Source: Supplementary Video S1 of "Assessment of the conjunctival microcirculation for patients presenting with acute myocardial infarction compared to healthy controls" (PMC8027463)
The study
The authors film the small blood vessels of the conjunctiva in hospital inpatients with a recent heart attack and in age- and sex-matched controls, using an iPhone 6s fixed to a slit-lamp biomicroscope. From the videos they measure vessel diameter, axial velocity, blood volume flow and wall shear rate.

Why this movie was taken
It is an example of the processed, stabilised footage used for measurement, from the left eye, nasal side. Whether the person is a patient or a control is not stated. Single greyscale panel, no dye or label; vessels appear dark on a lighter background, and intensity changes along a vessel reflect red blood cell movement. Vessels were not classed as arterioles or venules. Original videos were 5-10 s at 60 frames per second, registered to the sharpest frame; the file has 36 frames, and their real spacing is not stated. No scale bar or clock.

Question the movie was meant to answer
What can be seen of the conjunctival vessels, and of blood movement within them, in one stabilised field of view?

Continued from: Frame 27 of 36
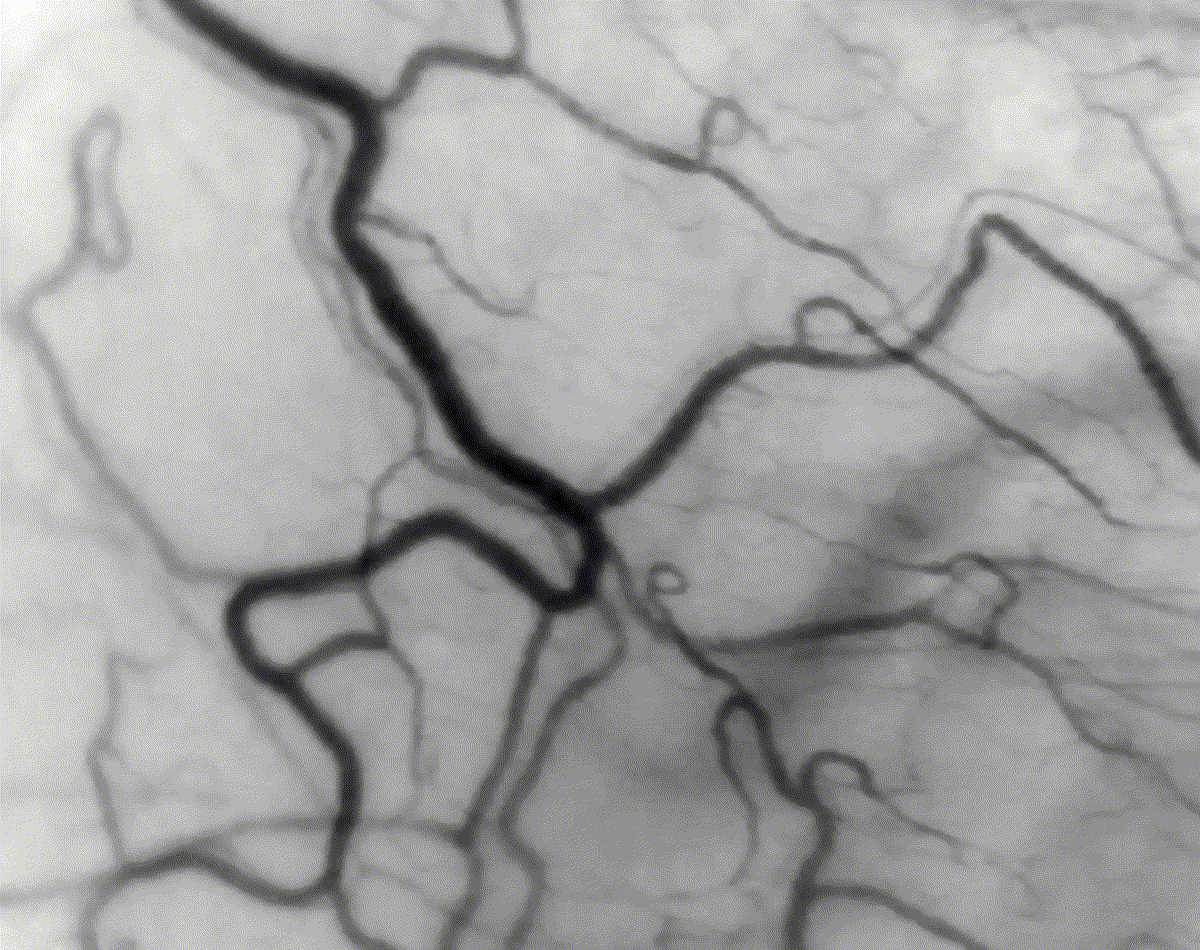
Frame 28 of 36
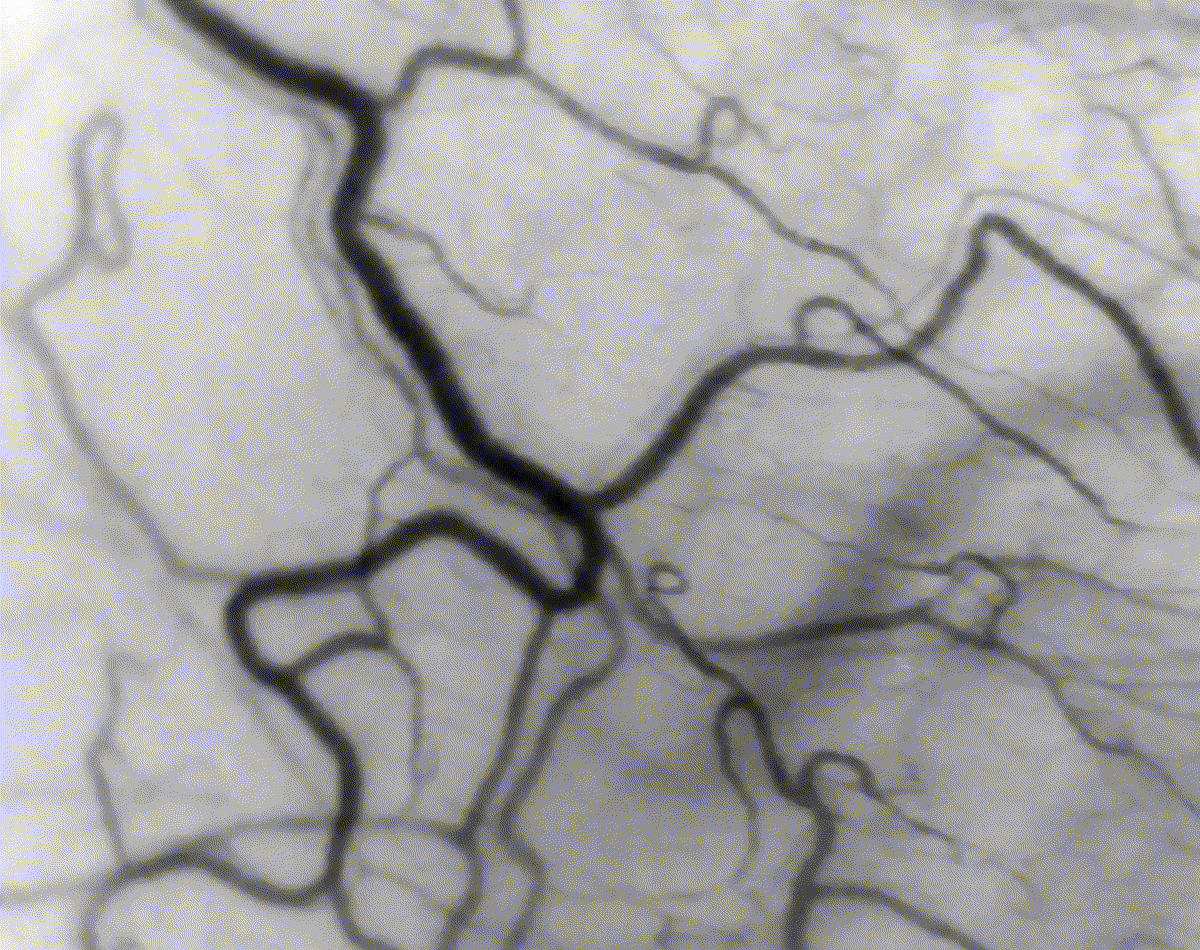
The darker patch of blood moves on along the outer limb of the right-hand branch toward the sharp bend, so the limb looks more even where the patch had added to the fixed dark stretch. This is red cell packing in transit, not a change in the vessel: the limb's calibre and the diffuse band beneath it are the same. The nearer part of the branch also moves inward, so the patch is on its way to the broad vessel. Denser and more plasma-rich lengths like these enter a venule as its tributaries deliver blood of different cell content.

The vessel leading to the fine-vessel polygon stays darkest beside its diffuse band, so overlap still fits there, on top of its own moving column. The faint strand in the polygon's interior still seems to divide it, consistent with a small capillary mesh, but its connections remain unproven.

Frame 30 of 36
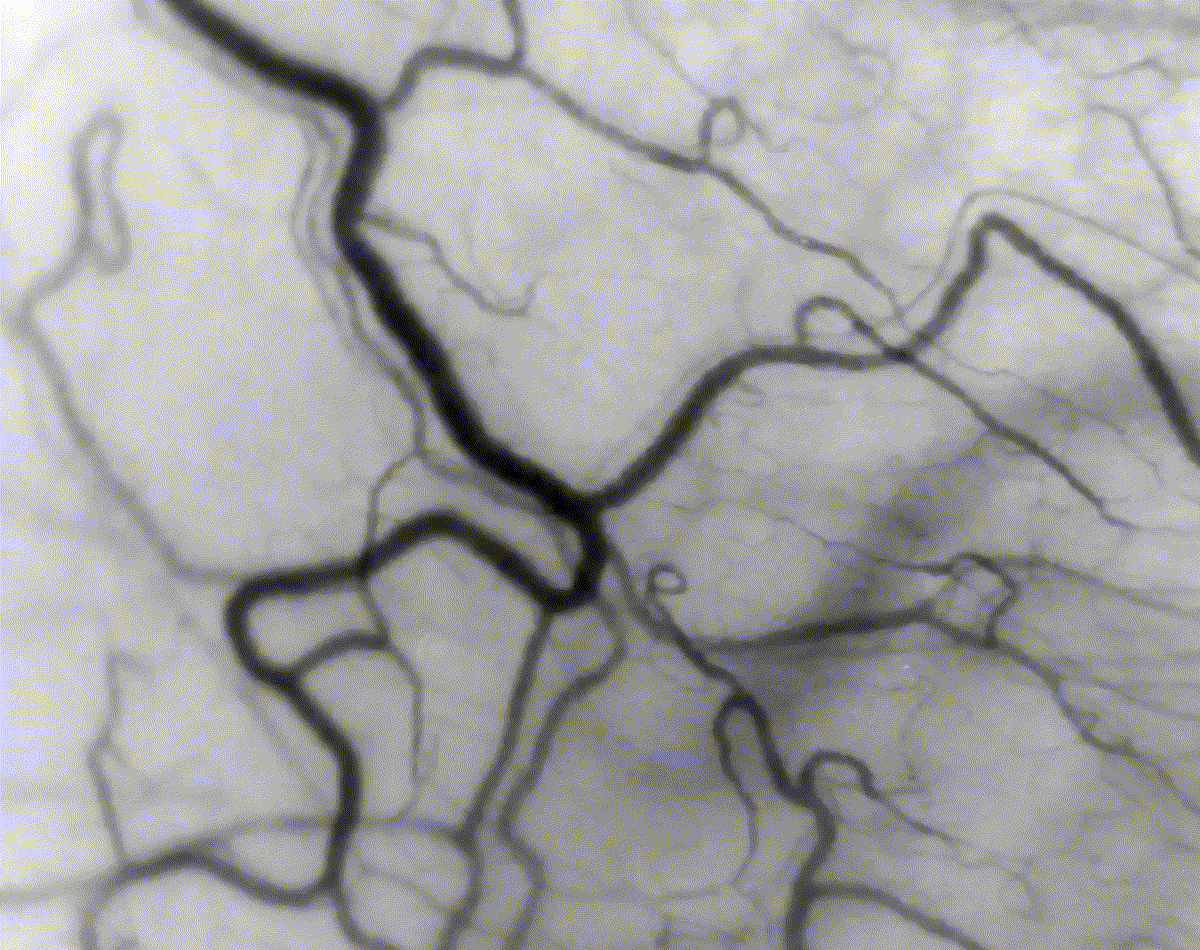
Blood across the network has slowed together, by about a fifth since the first frames, while its directions and vessel calibres stay the same. The fall is shared by the collecting venules and the thin companions, so it probably reflects a lower driving pressure upstream, such as the falling part of the heartbeat, rather than constriction of one vessel. With steady diameters, volume flow and wall shear rate must have dropped by about the same fraction. Whether the interval fits part of a heartbeat depends on the real frame spacing, which is not stated.

The tiny pale break in the upper side branch is distinct again in the same place, just as fine vessels sharpen, while red cells stream past it, so it is fixed. The strands inside the fine-vessel polygon also sharpen and seem to divide its interior into smaller compartments. This fits a small capillary mesh slightly better than a single ring, although strands at different depths could look the same.

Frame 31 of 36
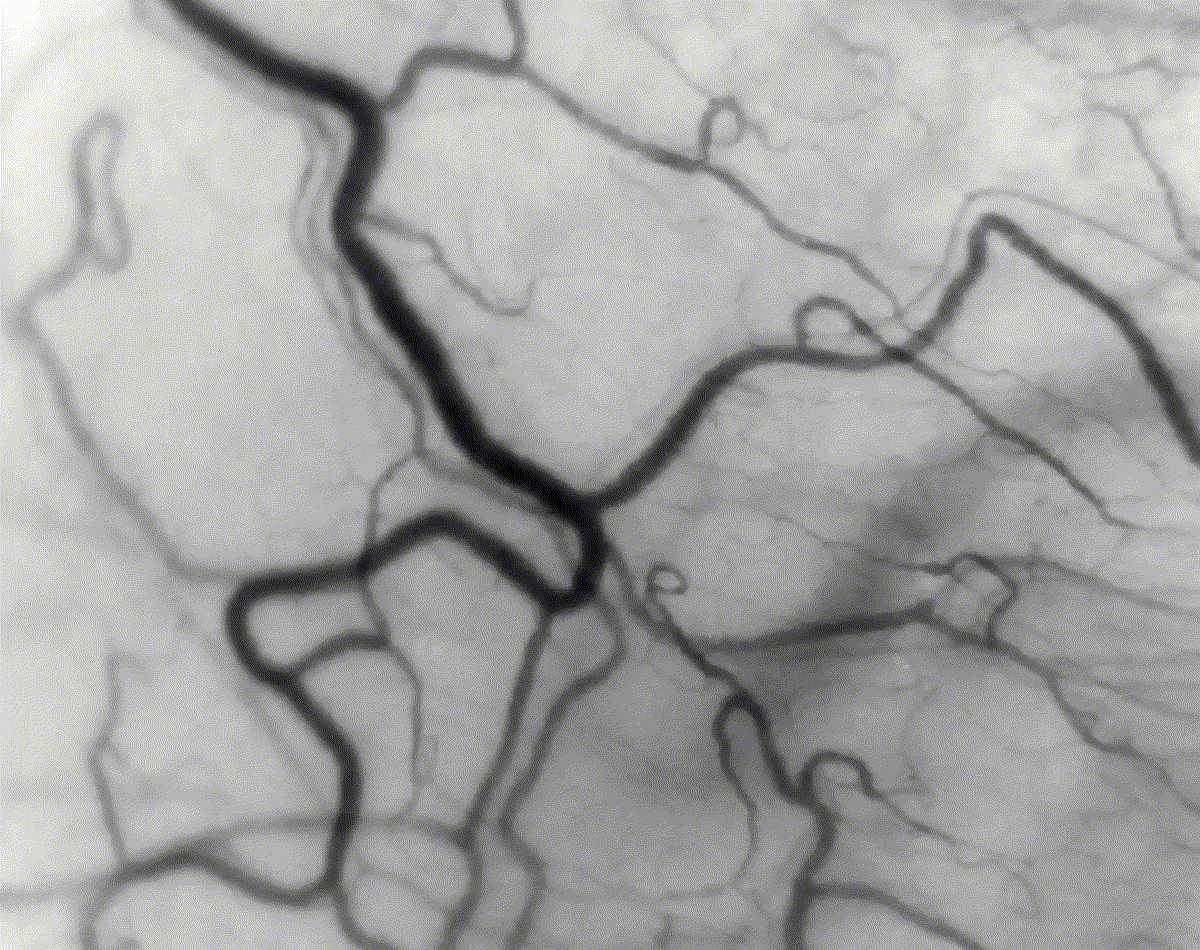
The lower right vessel is gathering blood as a venule. In its hairpin, blood climbs the thin limb toward the bend and runs on into the thicker limb, where it is joined by the stream arriving from the curled loop. The small looping side vessel then adds its own inflow, and the wider trunk carries everything away. Along this course the column speeds up, from about a third to rather more than half as fast again beyond the side vessel's entry. That is what happens when added volume outweighs the gain in calibre.

This vessel flows away from the broad one, so the field is drained by at least two separate venules. Over this single step, calibres hold, and the familiar columns of the upper side branch, the long thin vessel and the outer limb of the right-hand branch each move on inward. The strands inside the fine-vessel polygon change only within the flicker, so they add nothing about whether it is a true capillary mesh.

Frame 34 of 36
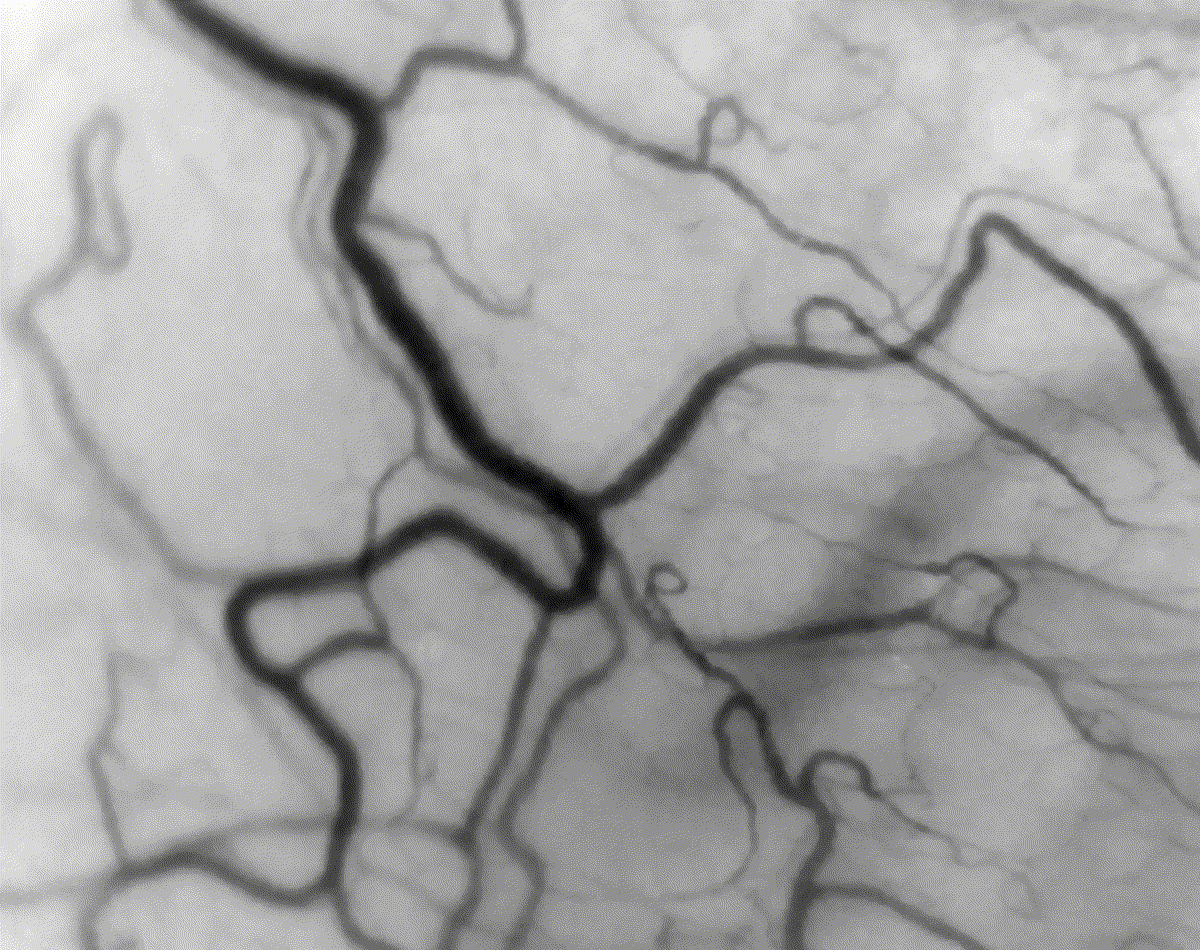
Uneven red cell packing keeps passing through two medium vessels, changing their darkness in opposite ways. The stretch of the upper side branch beside the small loop becomes more even, while the outer limb of the right-hand branch becomes less even. A single focus change should affect both in much the same way. Both columns are moving toward the broad vessel over this interval, so denser and more plasma-rich lengths replacing one another is the likelier cause. Each vessel also keeps a fixed dark stretch, near the small loop and near the diffuse band, that does not travel.

Flow remains slower than at the start across the network, with no visible change in calibre. Directions are unchanged: the tributaries run inward and the long thin vessel still delivers its train of cells and gaps. The small tangle on the lower right vessel keeps its layout, as it would if only focus were changing there.

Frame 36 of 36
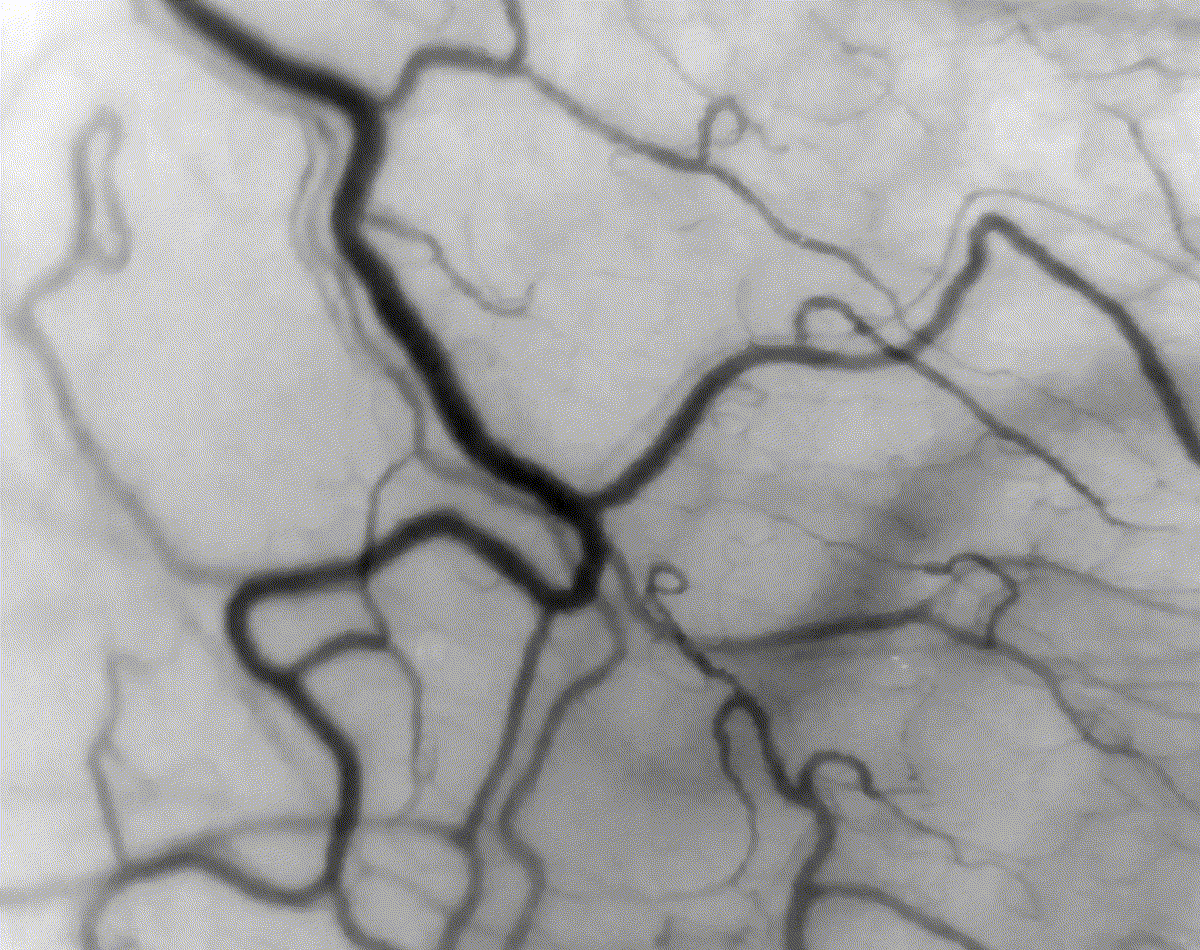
The conjunctival network ends with its calibres and layout unchanged and its blood still flowing in the directions it began with. The upper side branch, right-hand branch, short side branch and long thin vessel all empty into the broad vessel, which carries the blood toward its widest end. The tiny pale break in the upper side branch is at its strongest and in its usual place, while red cells pass it, so a surface glint or fixed kink is the best reading. The outer limb of the right-hand branch keeps its fixed darker stretch near the diffuse band.

The thin vessel below the curled loop looks beaded where it runs toward the hairpin. Over the recent frames the beads creep toward the hairpin, so red cell clusters separated by plasma are likelier than twisted strands, although overlap there adds some uncertainty.

Across the movie, diameters stay stable while blood moves throughout, slowing by about a fifth. The broad vessel is a collecting venule by its flow, and the inner companion is probably an arteriole. Speeds in millimetres per second remain unknown without a scale and true frame times.

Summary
The conjunctival network is visible because haemoglobin in its red cells absorbs light, so each dark line is a blood column rather than the vessel wall. One broad, winding trunk receives the right-hand branch, the upper side branch, a short side branch, a long thin vessel from the hairpin loop, and lower branches. Darker and paler stretches of blood travel along all of these toward the trunk, and the trunk's own faint ripples move toward its widest end. It is about a quarter wider beyond the entry of the right-hand branch. Converging flow makes it a collecting venule. A second venule at the lower right gathers blood from the hairpin, curled loop and side vessels and carries it away separately.

Calibres, bends and junctions hold from frame 1 to frame 36, with no visible constriction or dilation. Blood speed falls by about a fifth across the network, from the first frames to about frame 30, probably with the heartbeat. Focus also shifts: the left side is sharpest around frames 8–10 and the right side from about frame 21 onward, which explains why many faint strands seem to come and go.

Some features are fixed. The pale break in the upper side branch, faint at frames 10–12, clear at 22–26 and strongest at 34–36, stays in place while blood streams past. The dark stretches beside the small loop and near the diffuse band also stay.

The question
The movie answers the question well for layout, relative calibre and blood movement. Single frames hide the movement, because a replenished column looks unchanged, but following darkness along each vessel over successive frames reveals direction in most of the main and medium vessels. The long thin vessel moves about a third of its width per frame, and the trunk around two thirds of its width. The trunk estimate is less certain, because its dense column shows little contrast.

Absolute velocity, volume flow and wall shear rate need the missing scale and frame times. In other healthy eyes, conjunctival venules average about 0.5 millimetres per second [PMC6451216]. Nothing here shows whether this person had a heart attack. Directions in the outer companion, the strands inside the polygon and a few faint lower vessels remain weak or unresolved.

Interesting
1. In the inner companion, two streams run toward each other and meet just beyond the fork between the companions, most clearly up to about frame 30. One comes from each end, and both give off branches, so this is probably an arteriolar arcade fed from two sides. The blood must leave near the meeting point, perhaps through a link hidden by depth. The faint outer companion probably takes some of the upper stream. Imaging at several depths would test this.

2. A thin strand carries blood from the companion across the broad vessel and into a short branch that empties into it (seen throughout, read at frames 17–19). It may be a short arteriole-to-venule path that bypasses much of the capillary bed. Oximetry along it would show how much oxygen is lost on the way.

3. The pale thin vessel arching beside the right-hand branch's sharp bend carries blood outward, opposite to the branch and at least as fast per frame. Opposed flow in neighbours is typical of an arteriole and venule pair. The signal is weaker than in the wider vessels, so my confidence is moderate, and a sharper, longer recording would test it.

